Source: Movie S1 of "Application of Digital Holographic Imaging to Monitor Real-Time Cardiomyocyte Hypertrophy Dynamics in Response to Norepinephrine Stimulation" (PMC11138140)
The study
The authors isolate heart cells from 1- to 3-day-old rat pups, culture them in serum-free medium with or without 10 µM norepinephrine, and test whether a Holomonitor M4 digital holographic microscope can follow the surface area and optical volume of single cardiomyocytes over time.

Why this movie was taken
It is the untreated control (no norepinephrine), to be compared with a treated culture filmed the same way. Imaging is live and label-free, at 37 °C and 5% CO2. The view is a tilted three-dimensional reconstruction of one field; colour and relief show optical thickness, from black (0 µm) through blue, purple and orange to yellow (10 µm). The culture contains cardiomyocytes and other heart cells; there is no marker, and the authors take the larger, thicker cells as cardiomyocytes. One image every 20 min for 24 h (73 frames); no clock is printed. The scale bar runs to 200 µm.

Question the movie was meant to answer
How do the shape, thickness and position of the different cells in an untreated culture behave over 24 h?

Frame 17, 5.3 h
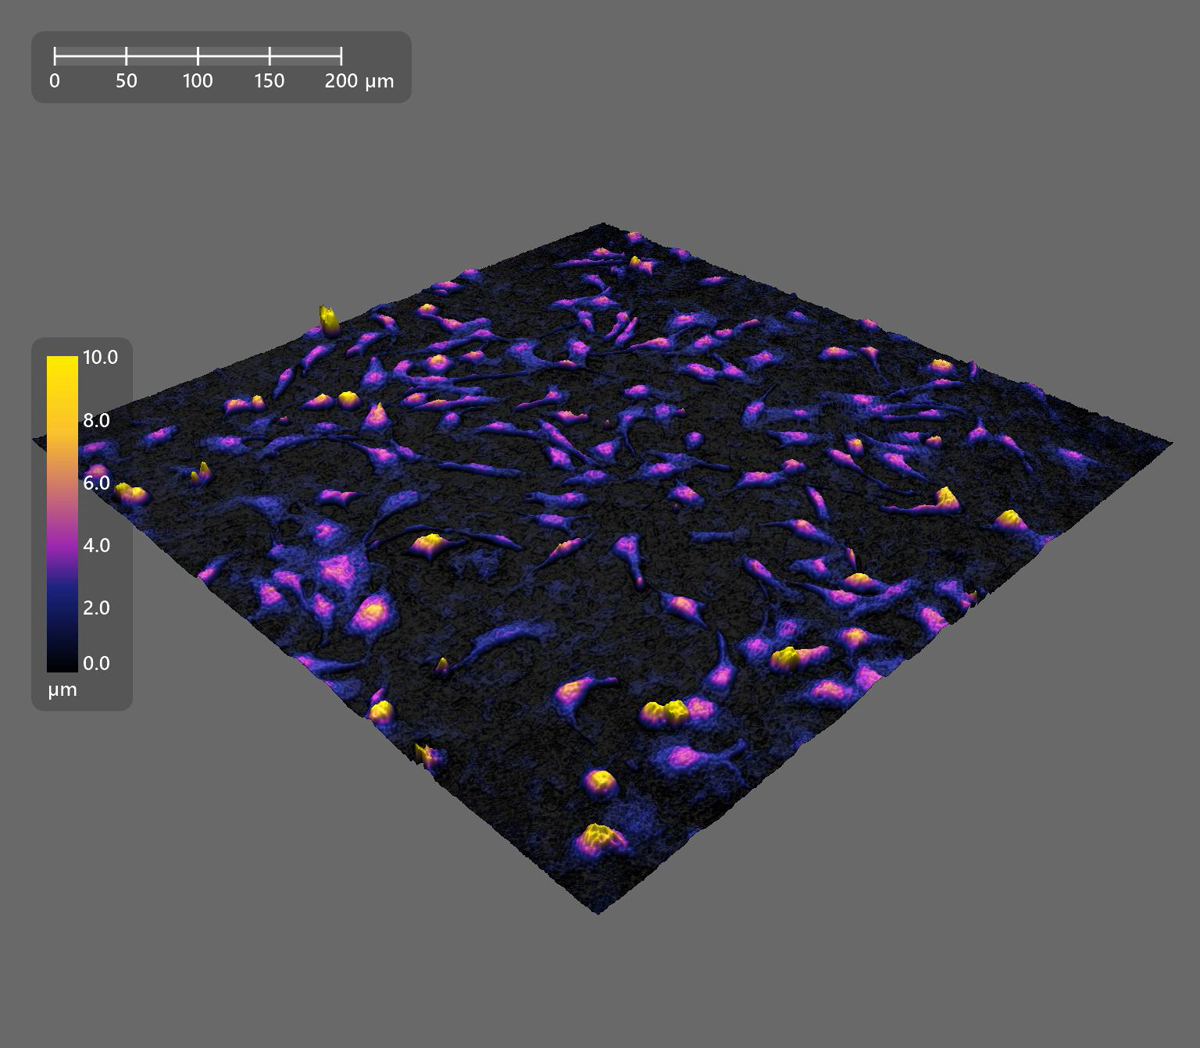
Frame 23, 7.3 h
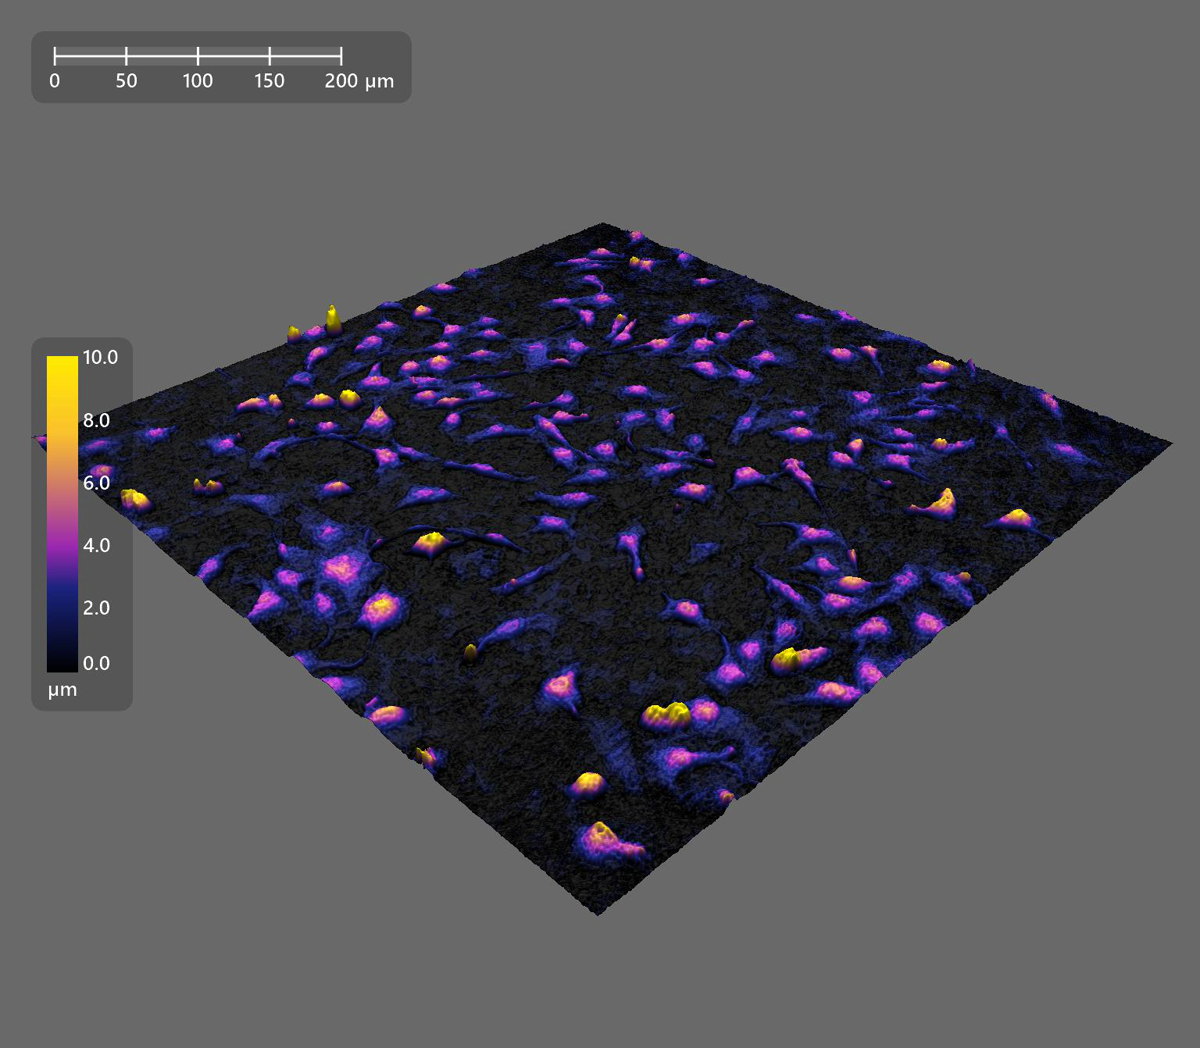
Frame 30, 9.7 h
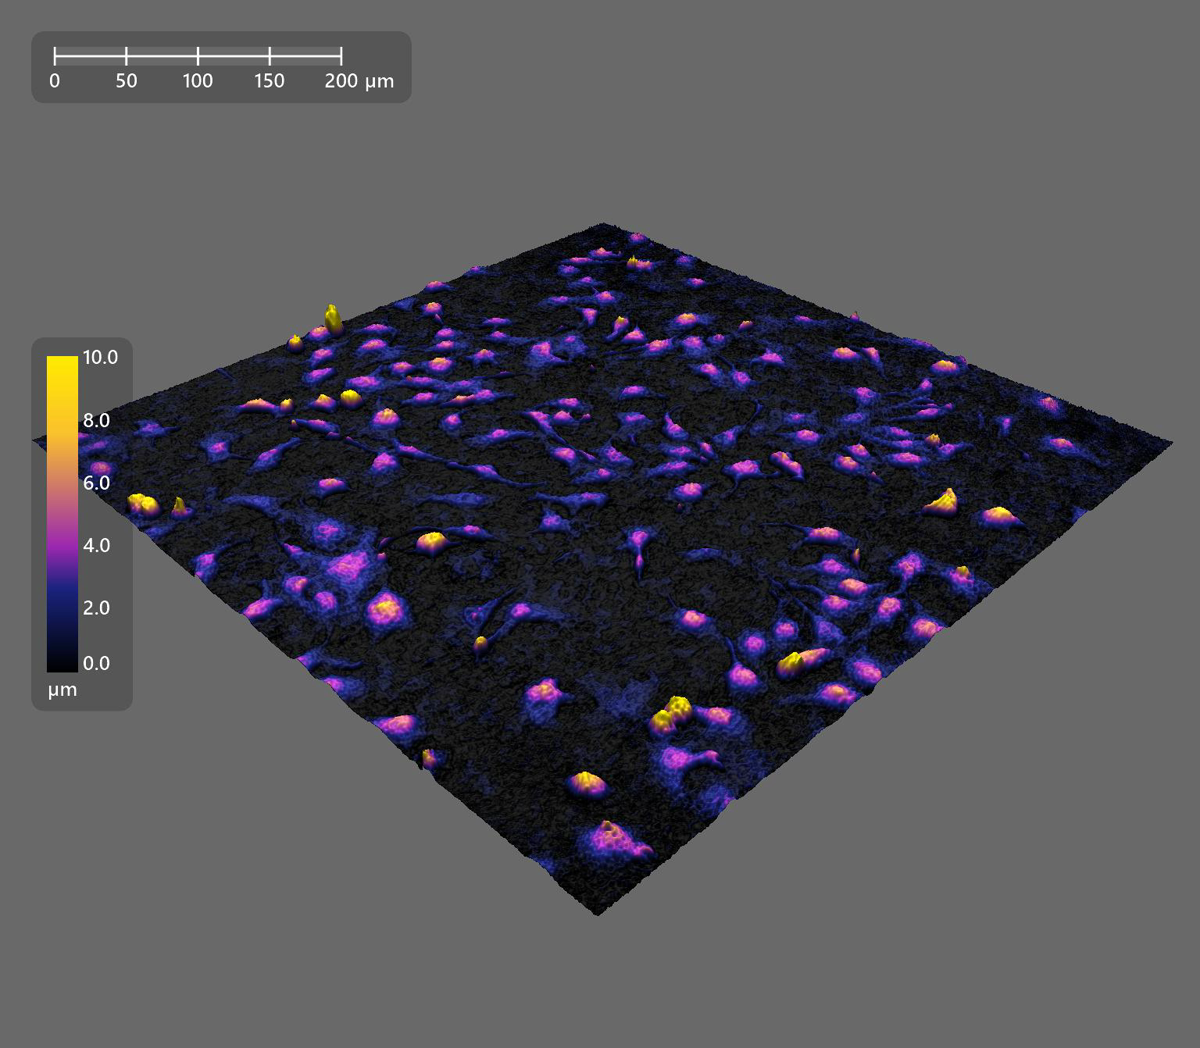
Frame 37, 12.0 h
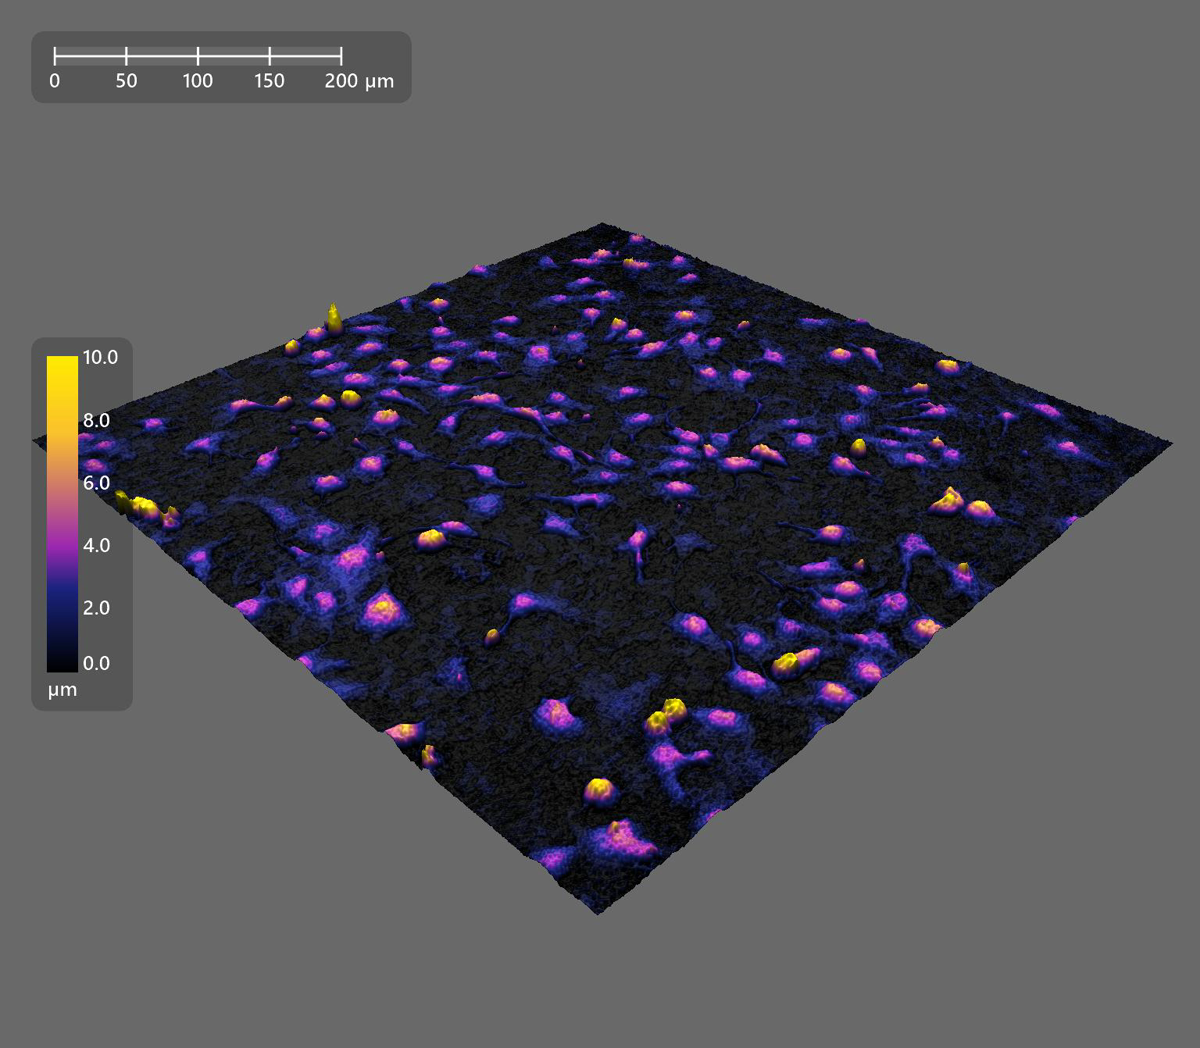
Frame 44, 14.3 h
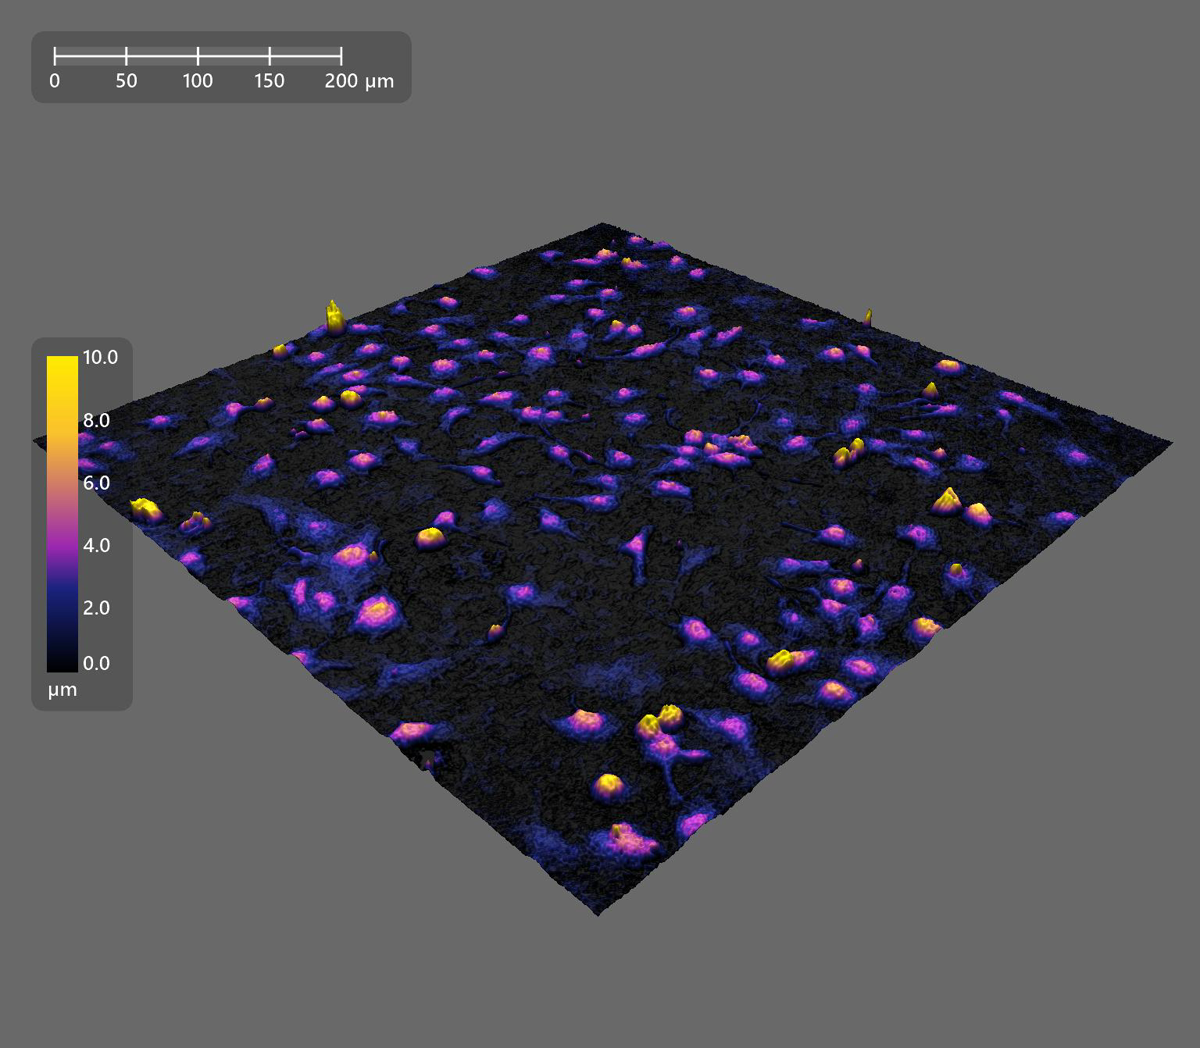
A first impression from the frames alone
A spindle holds, tows, reels in and probably takes up a dense dead-looking body over about 14 h. Seen: a thin cell at the spindle's tip collapses to a dense body by 4.3 h. It stays about 35 µm away until about 14.3 h, drifts with the spindle, then closes in, lies against the cell by 17.3 h and merges with its outline by 18.0 h. It does not reappear. Known: cardiac myofibroblasts and macrophages clear dead cells. Inference: this is capture by a long process, a ten-hour delay, then traction and engulfment. The unusual part is the long tethered wait before hauling. Alternatives are a trailing-process remnant being retracted, or a body lying on top of or under the cell.

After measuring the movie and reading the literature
Heart-culture cells park a dense lump, then retrieve it
In a rat heart-cell culture, a small dense lump at the end of one cell's long arm was towed for hours and then merged into the cell; a second cell in the same film pinched such a lump off its own body and took it back, so the lump is more likely part of the cell than a dead neighbour being eaten.

The decisive tests, for shared cytoplasm, death and a phagosome, cannot be made on this unlabelled film. What can be tested speaks against the first reader's story of a captured corpse.

The observation is real. A dense lump beside a spindle-shaped heart-culture cell is towed, drawn in and merged. It starts as a thickening on a process running from the spindle to a cell at the margin. At 4-5 h the far end lets go and the lump rounds up without losing volume. It approaches at once from 47 to 29.5 µm, holds at 33-38 µm from 7.7 to 14.7 h while both move, then closes to 16 µm by 17.3 h, flattening and trailing a tail. It is inside the outline by 18-19 h and does not leave by 24 h. There was no simple ten-hour wait.

Checking the other dense bodies found a second event. An elongated cell of about 1600 µm³ draws out into a soma and a thick rod. The rod rounds into a dense body up to 45.6 µm away, with the link lost in background for about 2 h. At 14 h it rejoins, and the object is again about 1500 µm³. There the lump plainly came from the same starting object, so no dead neighbour is needed. That makes 2 of 8 tracked bodies in this movie. The others stay, sit at the edge or are unclear. In the treated movie none of 3 was seen to do it, two of them not followed to the end.

I therefore favour retraction of the cell's own material, about 65%. Engulfment of a small separate cell remains possible for the first event, about 20%. The lump was thicker than the spindle's soma at the start, its volume suits a small non-cardiomyocyte, and its link was not above random background paths in 6 frames. An unequal or failed division with rejoining lobes is a further rival, about 10%, chiefly for the second event. Volumes come from display colours and are good to perhaps 10-30%. They cannot separate retraction from uptake in the first event.

The source paper does not mention it, and its figures show other cells and averages. The nearest opened paper shows astrocytes dragging proven corpses to their bodies; tail retraction in migrating fibroblasts is ordinary (abstract only). What is left as new is modest: in one culture, two cells recovered a rounded lump hours after parking it. Cause, force and cell type are untested.

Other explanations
(a) Capture and engulfment of a separate dying small cell, as first proposed. About 20% for event 1. For: 200-390 µm³ lies in the paper's non-cardiomyocyte range (mean about 400, Figure 1E); S2 has an isolated object of similar size that rounds up; glia drag corpses in. Against: no blebbing or volume loss, re-flattening before entry, and event 2, which needs no outside body. No death, membrane or acidification test exists.
(b) Unequal or failed division, or a second nucleus, with the two lobes rejoining. About 10%. For: event 2 starts from a compact object at frames 3-5 and splits into two lobes. Against: it elongates for about 2 h first, lobes are very unequal and the rod has no clear nucleus; event 1 shows no rounding of the mother. Untested without DNA stain.
(c) Overlap of two live cells, or a height-display or phase-unwrapping error. About 5%.

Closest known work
PMC3312890 (opened), nearest to the first reader's view: astrocyte processes adhere to dead cells and drag them to the cell body before engulfment. Same: process, hauling, merging. Differs: proven dead targets in injured brain cultures, whereas here the target may be the cell's own material.
PMC7262594 (opened): fly macrophages draw debris in with filopods; in vivo, professional phagocyte.
PMC8306806 (opened): review stating that cardiac myofibroblasts engulf dead cells with MFG-E8; no hauling in the passages read.
PMC10881163 (not opened; abstract): fibroblasts migrate with irregular, abrupt retraction of a narrow trailing edge. Nearest frame for the favoured reading.
PMC4558647 (not opened; abstract): neonatal cardiomyocytes binucleate on rigid surfaces; bears on rival (b).
Left as new: only a long-parked, rounded lump recovered hours later, 2 events, one culture.

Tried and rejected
My earlier draft misassigned one body: the thickening that condenses and is never taken up is the 172 µm³ one (frames 20-73), not the 390 µm³ one. It also wrongly said that hauling and merging were seen once; viewing another tracked body found event 2. Drift and repeated frames rejected. First colour-to-height map misread dark background; replaced. 'Too small to be a cell' is not safe. Volume gain cannot separate retraction from uptake. A two-lobed pair near (262,398) shortens its bridge but stays distinct to frame 73, so it is not counted.

